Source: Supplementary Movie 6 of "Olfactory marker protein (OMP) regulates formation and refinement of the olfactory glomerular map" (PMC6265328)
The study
The authors image odor responses of sensory axons in glomeruli of anaesthetised mice in which synaptopHluorin (spH), a green reporter of synaptic activity, replaces one or both copies of OMP. They compare OMP+/– with OMP–/– mice.

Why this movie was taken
It belongs to a set of three z-stacks (Movies 5-7) of one example glomerulus, apparently from an OMP–/– mouse: resting fluorescence, and responses to two odorants, ethyl acrylate and ethyl 3-hydroxybutyrate. This file looks like a response stack, by listed order probably ethyl acrylate (odorant not certain). In vivo two-photon imaging through a cranial window. Single grayscale panel of dF/F (spH fluorescence change during odor divided by pre-odor baseline); whether dark or bright means an increase is not stated. Successive frames are depths, not times: 38 planes 2 µm apart (the file has 39 frames). Direction of travel is not stated. No scale bar.

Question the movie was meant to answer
Where in the field, and at which depths, does spH fluorescence change when this odorant is given?

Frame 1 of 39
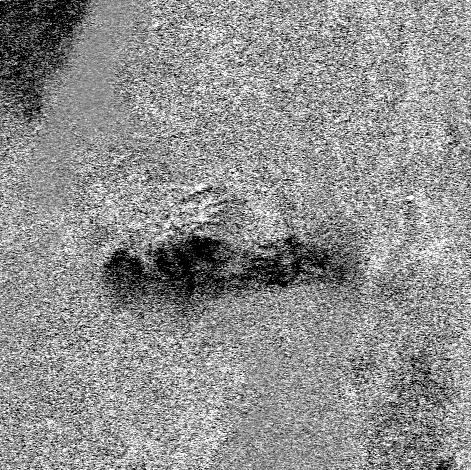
Each glomerulus is a ball of neuropil where olfactory sensory axons, normally all expressing the same odorant receptor, converge onto mitral, tufted and periglomerular dendrites. Odorant binding in the nose raises cAMP and triggers spikes, and the axon terminals release glutamate. SpH reports that release: its pHluorin is quenched inside acidic vesicles and brightens when fusion exposes it to neutral extracellular pH. In other work, OMP buffers cAMP (PMC7198493), and losing it slows odor responses (PMC3632605). Here spH apparently replaces both OMP copies, and the stack asks whether a glomerulus lacking OMP responds as one unit or only in parts.

At this depth, spH fluorescence changes in an elongated, lobed territory. This coherent dark signal is probably increased vesicle release, although the polarity is unstated. A second strong patch is cut off at the field corner, probably another glomerulus, and a weaker one lies over a glomerulus near the opposite corner. The resting stack shows axon fascicles here, so this plane is at the superficial edge of the glomerular layer. It also shows that grainy tissue is spH-rich, whereas smooth bands are spH-poor spaces between glomeruli. A brightly labelled axon wedge beside the territory does not release to this odorant but does to the other. Paired light and dark streaks lie on its fascicles, so they are probably slight displacement. One plane cannot show whether the lobes join at other depths.

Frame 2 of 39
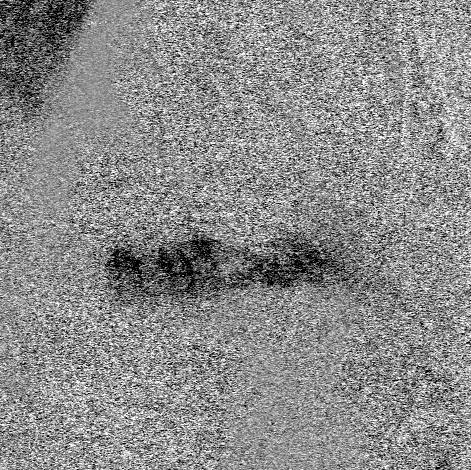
The responding axon terminals keep nearly the same layout one plane (2 µm) away, so the lobes are probably real neuropil structure, not noise. Two-photon sections a few micrometres thick overlap, though, so the planes are not fully independent. The paler gaps also persist, and a weaker signal still bridges the middle and far lobes along one edge. In other work, glomeruli have axon-rich compartments interwoven with dendrite-rich ones. Resting spH is somewhat lower in the gaps than in the lobes, so they probably hold fewer axons, with dendrites or vessels between.

The spH change is fainter in the central lobes and in both corner territories. A shared drop over 2 µm is hard to explain by each glomerulus thinning at once, so a difference in odor drive, release or averaging between planes is possible. The paired streaks have vanished although the axon fascicles remain in this plane at rest, which favours a brief displacement.

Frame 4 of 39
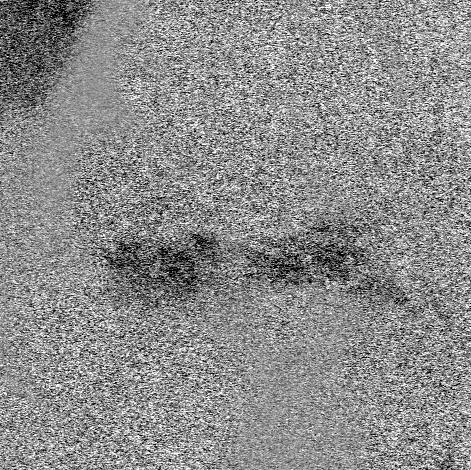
The responding terminals now fall into two groups, because the weaker response that joined the middle and far lobes along one edge fades over these 4 µm. The near and middle lobes, in contrast, merge more fully, so the gaps between lobes change with depth rather than running straight through. Such interleaving fits the axon and dendrite compartments of one glomerulus, but two adjacent glomeruli would also split this way. The gap between the groups is dimmer than either group at rest, though brighter than the smooth space outside, so it probably holds fewer spH-bearing axons. It does not respond to the other odorant at this depth either.

The far group extends outward and gains a thin oblique tail, first clear one plane earlier. This is probably a narrow rim of terminals, though a slightly displaced axon bundle could mimic it. The large corner territory persists, while the weak opposite one has nearly gone. Because different territories grow, split or fade, a uniform change in odor drive cannot explain everything here.

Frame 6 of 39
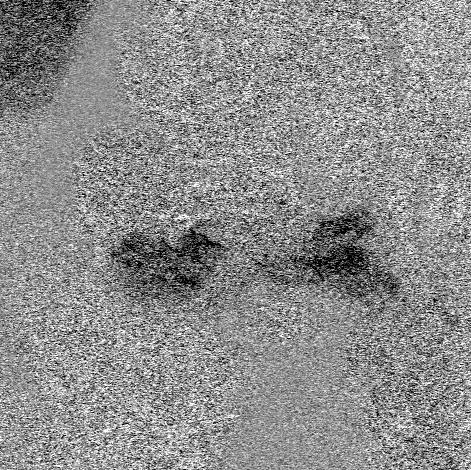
The responding axon terminals are now concentrated at the two ends of the territory, with the strongest spH change in the near group and at the outer end of the far group. Between them the response thins, over 4 µm, to a faint strand, so the two groups are still not clearly separate. The outer end strengthens across both steps and splits around a paler cleft, which is also dim at rest and so is probably a dendrite-rich pocket or vessel between clusters of terminals. The tail thickens and joins the lower cluster, favouring real terminals over a displaced bundle. A notch in the near group has a light patch beside it, however, so slight tissue movement may sharpen that edge.

The large smooth area alongside the far group stays unresponsive because it is nearly free of spH: at rest it is a dark space between glomeruli, probably holding periglomerular cell bodies and vessels. Resting spH in the two groups has barely changed over these planes, so their stronger signal is not explained by a falling baseline; more release, or more odor reaching the nose on these trials, is likelier.

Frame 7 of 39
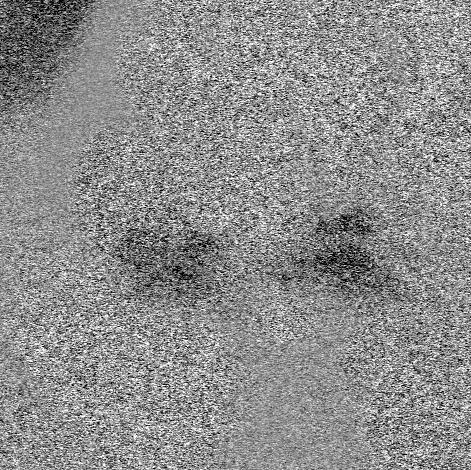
The near and far groups of axon terminals both show a weaker spH change 2 µm on: it falls by about 37% in the near group, which also looks more diffuse, and by about 30% in the far group. Resting spH in both is only slightly lower in this plane, so few terminals have been lost. A shared dip in odor delivery, release or trial averaging is therefore more likely than anatomy. The corner territory weakens by less than a tenth, so the dip does not touch all responding axons equally.

The near group's sharp notch and the light patch beside it disappear together, which supports slight tissue movement as the source of that edge rather than a dendritic pocket. The far group's paler cleft, in contrast, persists between the same two clusters, so it is more likely a real gap in the releasing axons. Its oblique tail is fainter but still attached, and the strand toward the near group remains weak and patchy. The two groups therefore still cannot be assigned to one glomerulus or two.

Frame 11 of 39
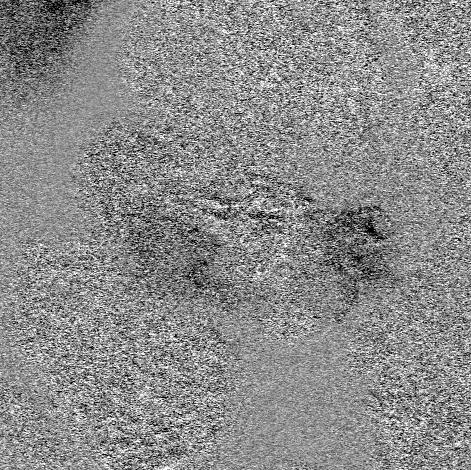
The far group of axon terminals closes up over these 8 µm. Releasing terminals first bridge its paler cleft along the outer rim, then fill it, leaving one block that is strongest at that rim. The cleft was therefore probably a local pocket of dendrites or a small vessel, not a boundary between two glomeruli. The outward tail shrinks, while a short new one reaches toward the smooth, spH-poor space.

The near and far groups strengthen and fade together from plane to plane, while their resting spH declines only gradually. Anatomy alone should change more smoothly, so variable odor delivery, release or few averaged trials probably contribute. The patchy response that briefly filled the gap between the groups has thinned. At rest, brightly labelled axons now enter that gap, and they release to the other odorant, so it holds differently tuned axons rather than empty tissue. Paired light and dark streaks lie along their fascicles, again suggesting displacement. The corner territory, meanwhile, has retreated and weakened.

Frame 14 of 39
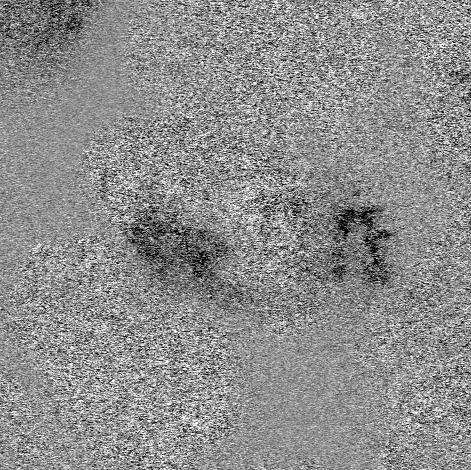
The responding terminals of the far group open out around a quiet core over these 6 µm. The solid block first thins in its middle, then resolves into a sharp arch of strong spH change, open toward the large smooth space, and its short tail on that side disappears. At rest the arch is also brighter than its core, so the core probably has fewer spH-bearing axons and is a dendrite-rich pocket or vessel with terminals around it.

Both groups' terminals weaken for two planes, then recover sharply in the last step, by about 1.7-fold, with no matching rise in resting spH. The near group becomes a compact band tapering toward the smooth space. The corner territory keeps weakening, so the recovery is not field-wide. The paired streaks vanish within one plane, again favouring displacement. Between the groups only a faint, diffuse response appears, although this grainy tissue is the brightest part of the glomerulus at rest and releases strongly to the other odorant. The gap is therefore mostly silent axons with a different odorant tuning, not a lack of axons.

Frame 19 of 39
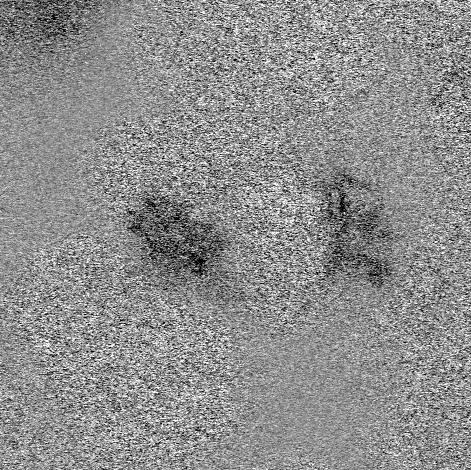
The two groups of responding terminals now separate more clearly, because the faint response between them is lost over these 10 µm. The tissue in between is not empty: at rest it is richer in spH than either group, and it releases strongly to the other odorant, to which the two groups barely respond. Axons with two odorant tunings therefore lie side by side, one set flanking the other. Only the near group's thin taper still reaches along the gap's edge, and it is fading.

Both groups weaken together over two planes, then recover together in one, by about 1.8-fold. Resting spH jumps by about a third at the same depth across all bright glomeruli, probably because excitation was raised, so part of the recovery is optical. That step is enough to explain the corner territory's smaller rise; the extra gain in the two groups fits variable odor delivery, breathing or trial averaging.

After recovery, the near terminals form a compact block with a persistent strong spot at its inner end. The far arch extends away from the smooth space and its core gains a weaker response, so releasing terminals probably cross the core at this depth; it is not uniformly silent.

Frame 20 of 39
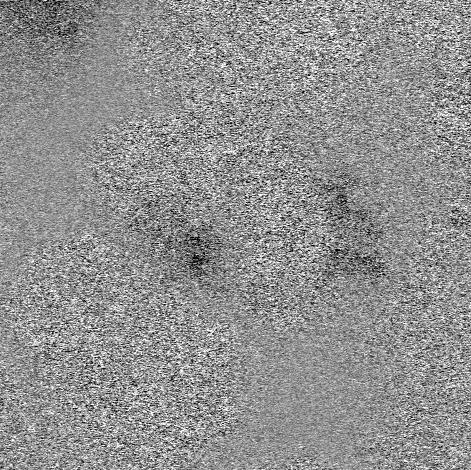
The near group's axon terminals respond over a much smaller area 2 µm on: the spH change fades across most of the compact block but persists at its inner end, in the strong spot and a weaker focus beside it. The far group and corner territory also weaken, though less, and the far group keeps its outline and its partly filled core. A shared dip in odor drive or trial averaging may therefore contribute, but it would not by itself favour the inner end so strongly.

That spot survived the earlier dip and recovery, and it is brighter at rest than the rest of the near group. It is therefore probably a dense local cluster of strongly releasing terminals, not noise or a low baseline inflating the ratio. Resting spH in the faded part is almost unchanged, so its axons are still there and simply report less release in this plane. The gap between the groups, rich in axons tuned to the other odorant, remains unresponsive.

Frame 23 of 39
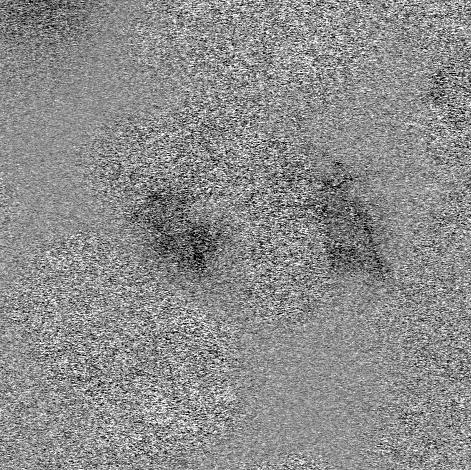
The near group's axon terminals respond across the whole block again. The spH change spreads outward from the inner-end spot within one plane and strengthens over the next two. Frame 20's shrinkage was therefore probably a dip in release, odor delivery or trial averaging, not the end of the releasing terminals. The corner territory does not strengthen alongside it, so a field-wide rise in odor drive cannot fully explain the recovery. The spot persists but stands out less as its neighbours respond.

The far group's core stays paler for two planes, then fills more evenly in the last. This supports releasing axons lying within the core, not only around it. Its outer flank sharpens into a thin, strong edge, perhaps a rim of terminals or slight displacement. A weak response extends from this group into the gap, over axons that release mainly to the other odorant, so the two sets may mix a little at their border; there is no clear bridge. A faint patch beyond the far group lies on a small, separate glomerulus that is bright at rest, so it is probably a weak response there.

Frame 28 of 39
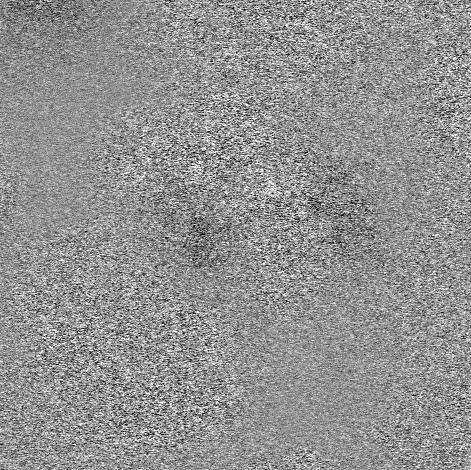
Both groups of axon terminals keep releasing through four more planes, then their spH responses collapse together in the last 2 µm step, by about 55% each. Resting spH there falls only slightly, and the corner territory hardly changes, so the stack has not left the releasing neuropil. The other odorant's response, recorded from the tissue between the groups, does not collapse at this depth. A dip in odor delivery, release or averaging on these particular trials, or adaptation, is the likeliest explanation. The near group's inner-end cluster is again the clearest survivor, as in the earlier dips. It is brighter at rest than its surroundings, which supports a persistent local source of strong release.

Before the collapse, the far group's weak extension into the gap recedes, so it probably did not join the near group here. Its terminals also break into smaller clumps around paler pockets, and a paler pocket appears within the near group, fitting interwoven axon and dendrite compartments. The faint response in the small glomerulus beyond the far group comes and goes and is absent in the last plane.

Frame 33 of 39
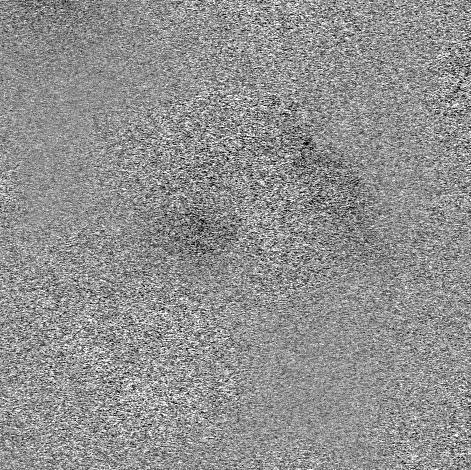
The responding axon terminals recover only partly over these 10 µm. Resting spH in both groups declines only gradually, so loss of axons alone cannot explain why release stays well below its level before the collapse. Weaker odor drive or adaptation on these trials is likely, with deeper tissue scattering more light as well. The smooth spH-poor spaces keep their noise level until the last plane, where every region at rest also becomes brighter, probably through raised excitation. Their new grain therefore reflects more detected light, not less spH, and part of the last step's recovery is optical.

The near group's inner-end cluster persists in every plane and is broader, but more diffuse, by the last one. The far group instead changes shape: a brief strong spot at its inner edge gives way to an oblique band that extends away from the large smooth space. This band follows the outer border of the spH-rich neuropil and has no obvious light partner, favouring a rim of releasing terminals over displacement. One plane before the last, a weak response arches toward the near group, but it fades again, so a bridge remains unproven. The corner territory weakens until the same brightness step.

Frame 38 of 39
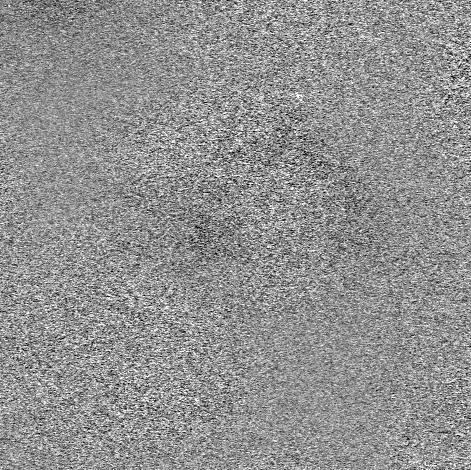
The near and far groups of axon terminals now appear joined by a weak band of release. The spH response arches between them around a paler, grainy region in two successive planes, fades with both groups, returns in the next plane and is faint in the last. Because the arch returns in the same place, the bridge is unlikely to be a chance fluctuation. The region it encloses is not an empty pocket: it contains spH at rest and releases to the other odorant. The arch itself also overlaps tissue that responds to that odorant, so the two sets of axons may mix here, or scattered out-of-focus light may blur them together. One glomerulus with differently tuned axon sectors now looks more likely, although touching neighbours are not excluded.

The shared fade and one-step recovery again fit variable release, odor delivery or trial averaging better than anatomy. The far group's rim is strongest after that recovery, along the edge of the spH-poor space. Both groups weaken again in the last plane while the corner territory persists, so a field-wide drop in odor drive is not enough to explain it. The smooth space turns grainier as its background brightens, and the resting image has lost its fine structure, as expected from scattering in deep tissue.

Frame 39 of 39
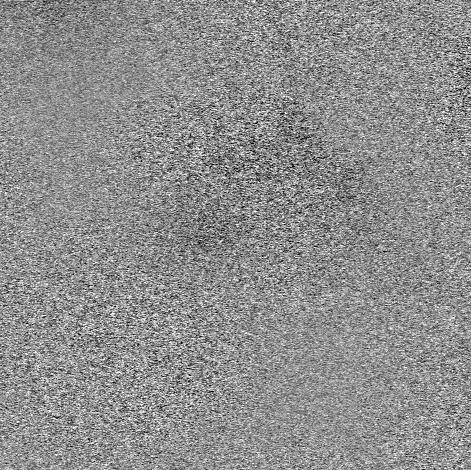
The near and far groups of axon terminals still release weakly in this last plane, so the stack ends before the responding neuropil clearly does. The spH response between them looks slightly broader and the enclosed paler region less distinct. This could be axons of this tuning spreading into the other odorant's sector, or deep-tissue blur mixing the two. The difference is close to the noise, so one glomerulus remains likely rather than proven. The corner territory fades a little too.

The large smooth area was never a silent pool of axons: at rest it is the spH-poor space beside the glomerulus. The overall softness of this plane fits deep tissue, since the other end of the stack holds the fascicles of the nerve layer.

Across roughly 75 µm, the response stays confined to the same few territories. The two groups rise and fall together, more closely than either follows the corner territory, and too abruptly for anatomy. They therefore probably share the same odor input, as axons carrying one receptor would. Through most of the depth the gap between them is filled by axons that release to the other odorant. This glomerulus thus behaves as differently tuned sectors; whether losing OMP causes this needs OMP+/– glomeruli.

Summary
Odor-driven spikes make olfactory sensory axons release glutamate inside glomeruli, and spH brightens as vesicle fusion exposes it to neutral pH. The frames are depths, so they map where release occurs, not when it begins or ends. The resting stack starts among axon fascicles, so the planes run downward from the superficial edge of the glomerular layer. Assuming dark means increased fluorescence, releasing terminals form one lobed band at the first plane. They separate into two groups joined by a thin strand by about 10 µm (frame 6) and are clearly divided at about 36 µm (frame 19). The tissue dividing them is rich in spH at rest and releases to the other odorant of the set, so it holds differently tuned axons. Within the far group, terminals open around a quiet core at about 26 µm (frame 14), which later responds weakly. Both groups collapse at about 54 µm (frame 28) although their resting spH hardly changes, recover only partly, and appear joined by a faint arch near 66-74 µm (frames 34-38). A separate corner territory, probably another glomerulus, responds most strongly in the early planes. Abrupt shared changes between planes probably reflect variable odor delivery, release or averaging. Steps in overall brightness (clearest at frames 17 and 33) add an optical part.

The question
The movie, read with its companion stacks, largely answers this. The spH change is confined mainly to two flanking parts of one spH-rich territory and one corner territory. Large smooth areas change little because they are spH-poor spaces between glomeruli, while neighbouring grainy glomeruli are rich in spH but mostly silent to this odorant. The response is strongest in the early planes (frames 1-6), remains clear as two separate groups at frame 19, and is weak but detectable from frame 28 to the end, so the deep limit is not captured. The gap between the groups contains axons that are silent here but respond to the other odorant, giving nearly complementary maps through most of the depth. The set's caption calls this one functionally heterogeneous glomerulus; the images alone cannot fully exclude touching neighbours. Polarity and which of the two odorants this is remain unstated. An effect of OMP needs OMP+/– glomeruli.

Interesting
1. Two axon populations interlock: the responding groups flank a sector tuned to the other odorant (frames 14-27). At frame 19 that sector is silent here, and the groups barely respond to the other odorant. Axons with different receptors sharing one glomerulus would explain this. Confidence is high in the functional split and moderate in its cause; label axons by receptor in the same volume.

2. The near group's inner-end cluster survives each dip (frames 16, 20, 28), becoming more diffuse by the end. It is also brighter at rest than its surroundings, so low baseline does not explain it; a dense column of strongly releasing axons is likelier. Confidence is moderate; compare raw ΔF with baseline, and image presynaptic calcium.

3. The two separated groups dip and recover in step from plane to plane (correlation about 0.9), while the corner territory follows less closely and the other odorant's stack does not share these dips (frames 7, 20, 28, 36). This fits axons with one receptor sampling the same variable odor input, or inhibition from periglomerular cells onto their terminals. Confidence is high for the co-variation and low for the cause; repeat odor trials at one fixed plane while recording breathing, then block GABA-B receptors.

